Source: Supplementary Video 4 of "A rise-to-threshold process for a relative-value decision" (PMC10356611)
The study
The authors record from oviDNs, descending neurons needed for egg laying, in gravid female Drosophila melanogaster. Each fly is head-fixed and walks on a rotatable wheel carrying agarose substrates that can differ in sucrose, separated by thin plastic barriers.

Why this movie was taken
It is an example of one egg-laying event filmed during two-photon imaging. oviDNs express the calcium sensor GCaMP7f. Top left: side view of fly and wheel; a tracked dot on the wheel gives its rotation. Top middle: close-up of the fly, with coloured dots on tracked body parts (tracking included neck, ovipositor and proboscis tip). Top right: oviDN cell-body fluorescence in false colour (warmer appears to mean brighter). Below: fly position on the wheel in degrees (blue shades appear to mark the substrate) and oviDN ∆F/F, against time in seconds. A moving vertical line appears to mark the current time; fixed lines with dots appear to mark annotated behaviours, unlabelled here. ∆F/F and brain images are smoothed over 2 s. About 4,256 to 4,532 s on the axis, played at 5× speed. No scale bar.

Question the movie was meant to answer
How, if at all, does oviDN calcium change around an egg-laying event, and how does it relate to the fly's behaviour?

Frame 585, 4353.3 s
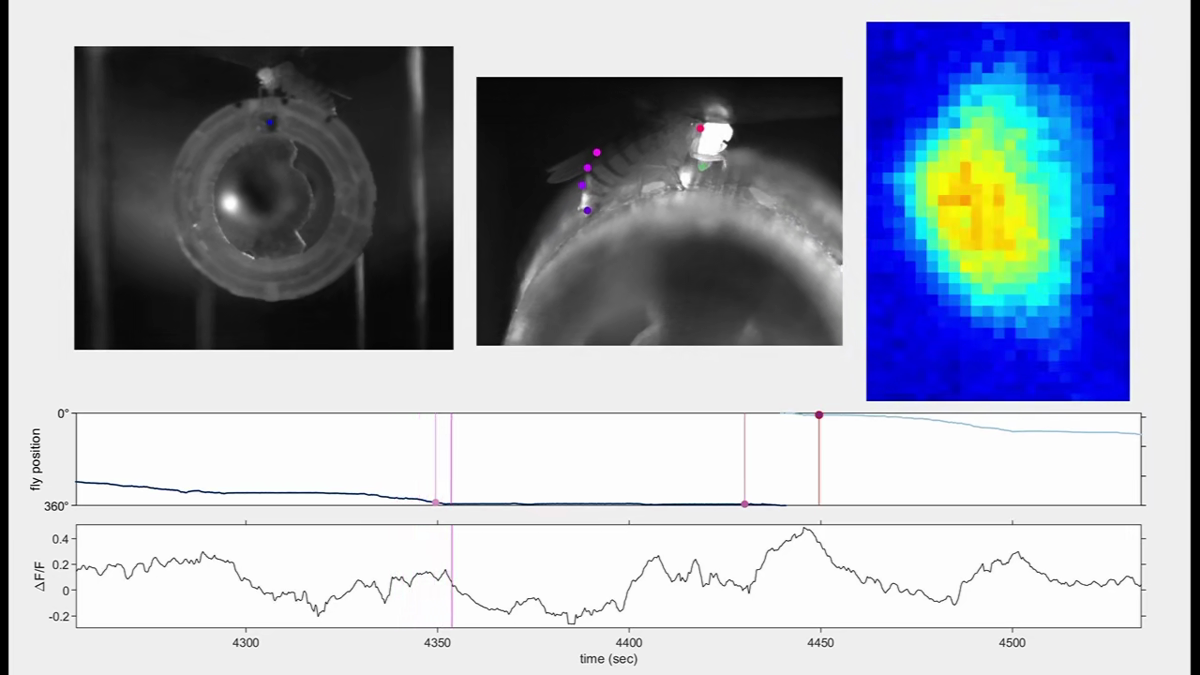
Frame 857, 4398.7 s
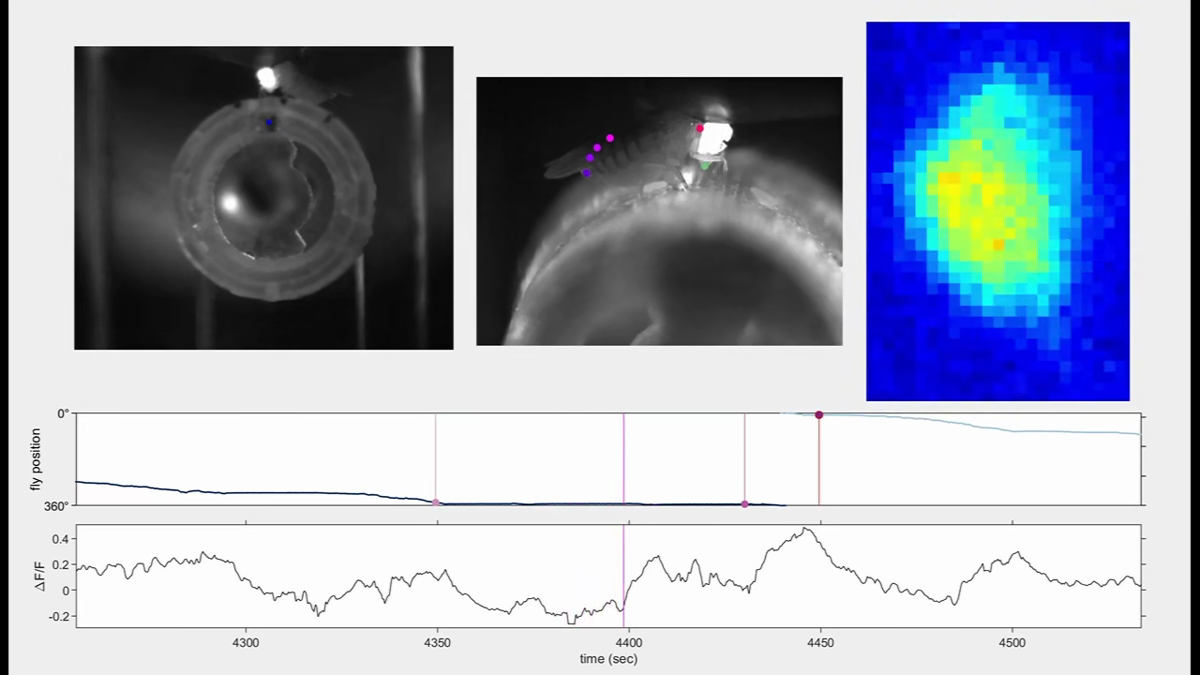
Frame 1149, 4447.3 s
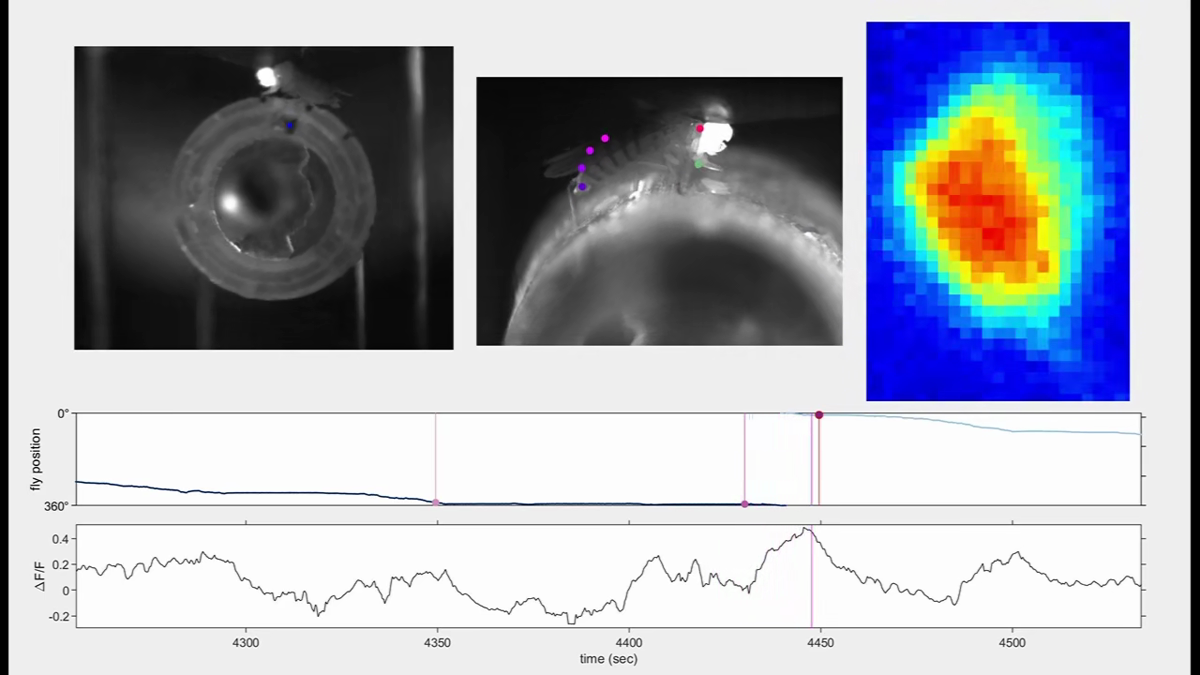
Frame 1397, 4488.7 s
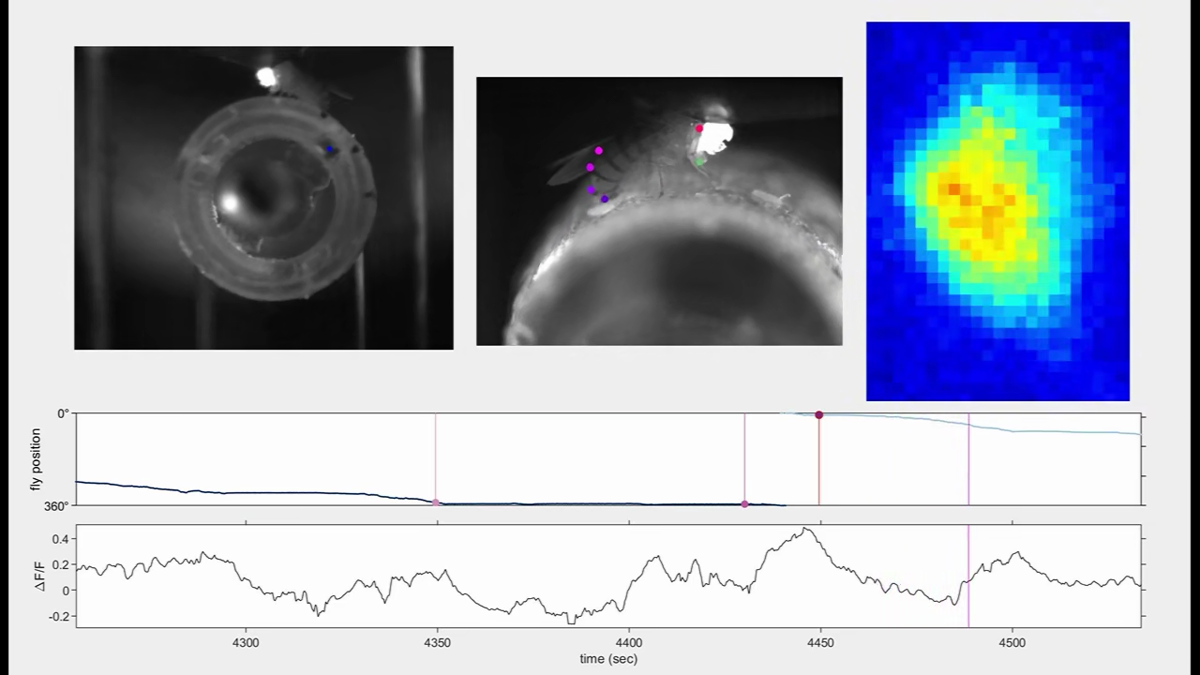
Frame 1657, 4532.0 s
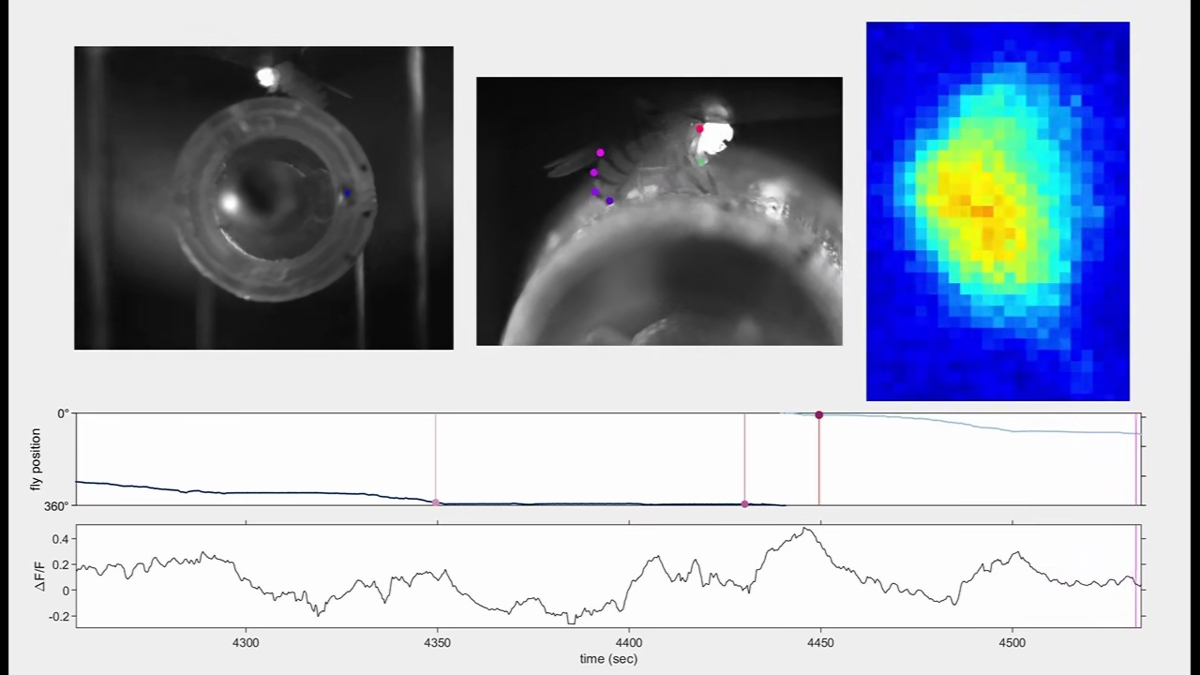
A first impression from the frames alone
OviDN calcium rebounds about 50 s after laying, as the curled tip is raised. Seen: ∆F/F goes from about -0.1 near 4,485 s to about 0.3 near 4,501 s, and the soma rewarms. The rebound starts quickly as the tip uncurls, and it reverses around the next forward curl near 4,507 s. The laying decision already lies behind, so a pre-laying rise alone does not explain it. My notes record a similar rebound in another example from this study. Inference: release from post-laying inhibition or uterine feedback, an ovipositor-withdrawal or walking signal, or an early start to the next cycle.

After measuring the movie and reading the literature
Egg-laying neuron brightens again after the egg
After two of two naturally laid eggs from a single fly, the neuron that drives egg-laying brightened again, starting about 35 seconds after the egg and at nearly the same time as the curled abdomen straightened, but the paper's average over 41 eggs shows no second peak, so it is most likely one of this neuron's usual ups and downs.

What decides most here speaks against a special post-laying signal: the paper's mean over 43 traces (41 eggs, 8 flies) returns to baseline and stays flat to +100 s, whether aligned to bend, deposition or cleaning; 29 oviDNa traces also show no clear second peak. The test the claim needs, aligning all 41 eggs to the moment the abdomen straightens, needs the authors' data and could not be run.

What is seen: after laying, the fly keeps its abdomen curled under, then straightens it. In this movie oviDN calcium falls to -0.11 at +35 s and climbs to 0.30 at +52 s; the soma picture agrees. In Video 3, an earlier egg of the same fly, it falls to -0.10 at +37 s and climbs to 0.28 at +53 s. So the rebound appears in 2 of 2 spontaneous eggs, one fly. It is absent in the one light-evoked egg (Video 5), where a light pulse cuts the test short at about +51 s.

Rise and straightening coincide: calcium starts 1 to 1.5 s before the tip here, and 0 s before to 3 s after it in Video 3, with 2 s smoothing. Which comes first is unresolved. The next curl does not end the rebound; the peak is 8 and about 13 s earlier.

Is it unusual? Peaks of similar prominence occur before laying, and 8% of shifted windows match the similarity of the two eggs. Yet the rise at this uncurl is the largest of 5 in this movie, and Video 3's the largest of 4, so chance is not proved either.

Causes are untested. Tip angle predicts calcium only in the two post-laying stretches; over whole movies the sign reverses, and abdomen length does not show the paper's positive correlation. Walking explains some of the trace (up to r = 0.87 before laying) but runs opposite to calcium from +5 to +35 s (-0.86 here), so it is weakened rather than excluded. Sucrose is unlikely: crossings change the mean by about 0.05, and Video 3 stays on 0 mM.

The paper plots these two eggs in Fig. 1g but cuts both while calcium is rising, and single traces stop at the bend. I therefore read this (inference, about 60%) as an ordinary oviDN fluctuation at the end of the post-laying curl, partly plotted and not discussed. About 10% remains for a repeatable rise at the uncurl that averages hide.

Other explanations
1. Posture feedback or an end-of-curl signal, about 15%. For: rise and uncurl coincide in 2 of 2 spontaneous eggs; r(F, tip angle) after +15 s is 0.77 and 0.62. Against: over whole movies it is -0.11, -0.45 and -0.32, and 0.09 post-laying in Video 5.
2. Walking-related activity, about 13%. For: slowly filtered speed correlates with F before -130 s (0.87 here, 0.69 Video 5, 0.11 Video 3), post-laying (0.44, 0.52, 0.54) and over whole movies (0.38, 0.29, 0.51; shift-test p 0.15, 0.57 and <0.01, Video 5 having light pulses); walking starts at +39 s in Video 3 and stops near the peak here. Against: from +5 to +35 s the correlation is -0.86, -0.60 and -0.43; other walk onsets in the two movies give -0.16 to +0.17; paper's speed correlation is near zero.
3. Release from post-laying inhibition or uterine emptying, about 5%. Untested; the flat average is against it unless delay varies.
4. Early start of the next cycle, about 2%; no ovulation-like elongation seen before the rebound, not scored by a blind method.
5. Sucrose change, about 2%. Crossing 500 to 0 mM changes mean dF/F by only about 0.04-0.05 (Fig. 4b, Extended Data Fig. 8) and Video 3 stays on 0 mM.
6. Motion or focus, about 3%.

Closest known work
Nearest: PMC10356611 (opened; source). Same two eggs, partly plotted, and means returning to baseline. Left as new: the full second peak in 2 eggs of one fly and its coincidence with the uncurl, neither described in the passages read. PMC10713638 (opened): after an egg, flies curl the abdomen while walking, optionally groom, then show abdominal contortions; same behaviour, no oviDN calcium after laying in the passages read. PMC12447867 (opened): connectome of the oviposition inhibitory neuron; no post-laying activity in what was returned. PMC9616500, PMC4425497: not opened, abstracts only.

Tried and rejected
Calcium leading the tip by about 2 s: my first reading from this movie, withdrawn; threshold onsets give +1 to +1.5 s here, 0 or -3 s in Video 3. A general tip-angle code (8 s filter): post-laying r 0.69, 0.79 and -0.03, whole movies -0.14, -0.52 and -0.33. Next curl ending the rebound: rejected, the peak precedes it in 2 of 2. Walking alone: weakened, not excluded. Cleaning by the hind legs was viewed but not scored. Literature searches gave nothing closer.

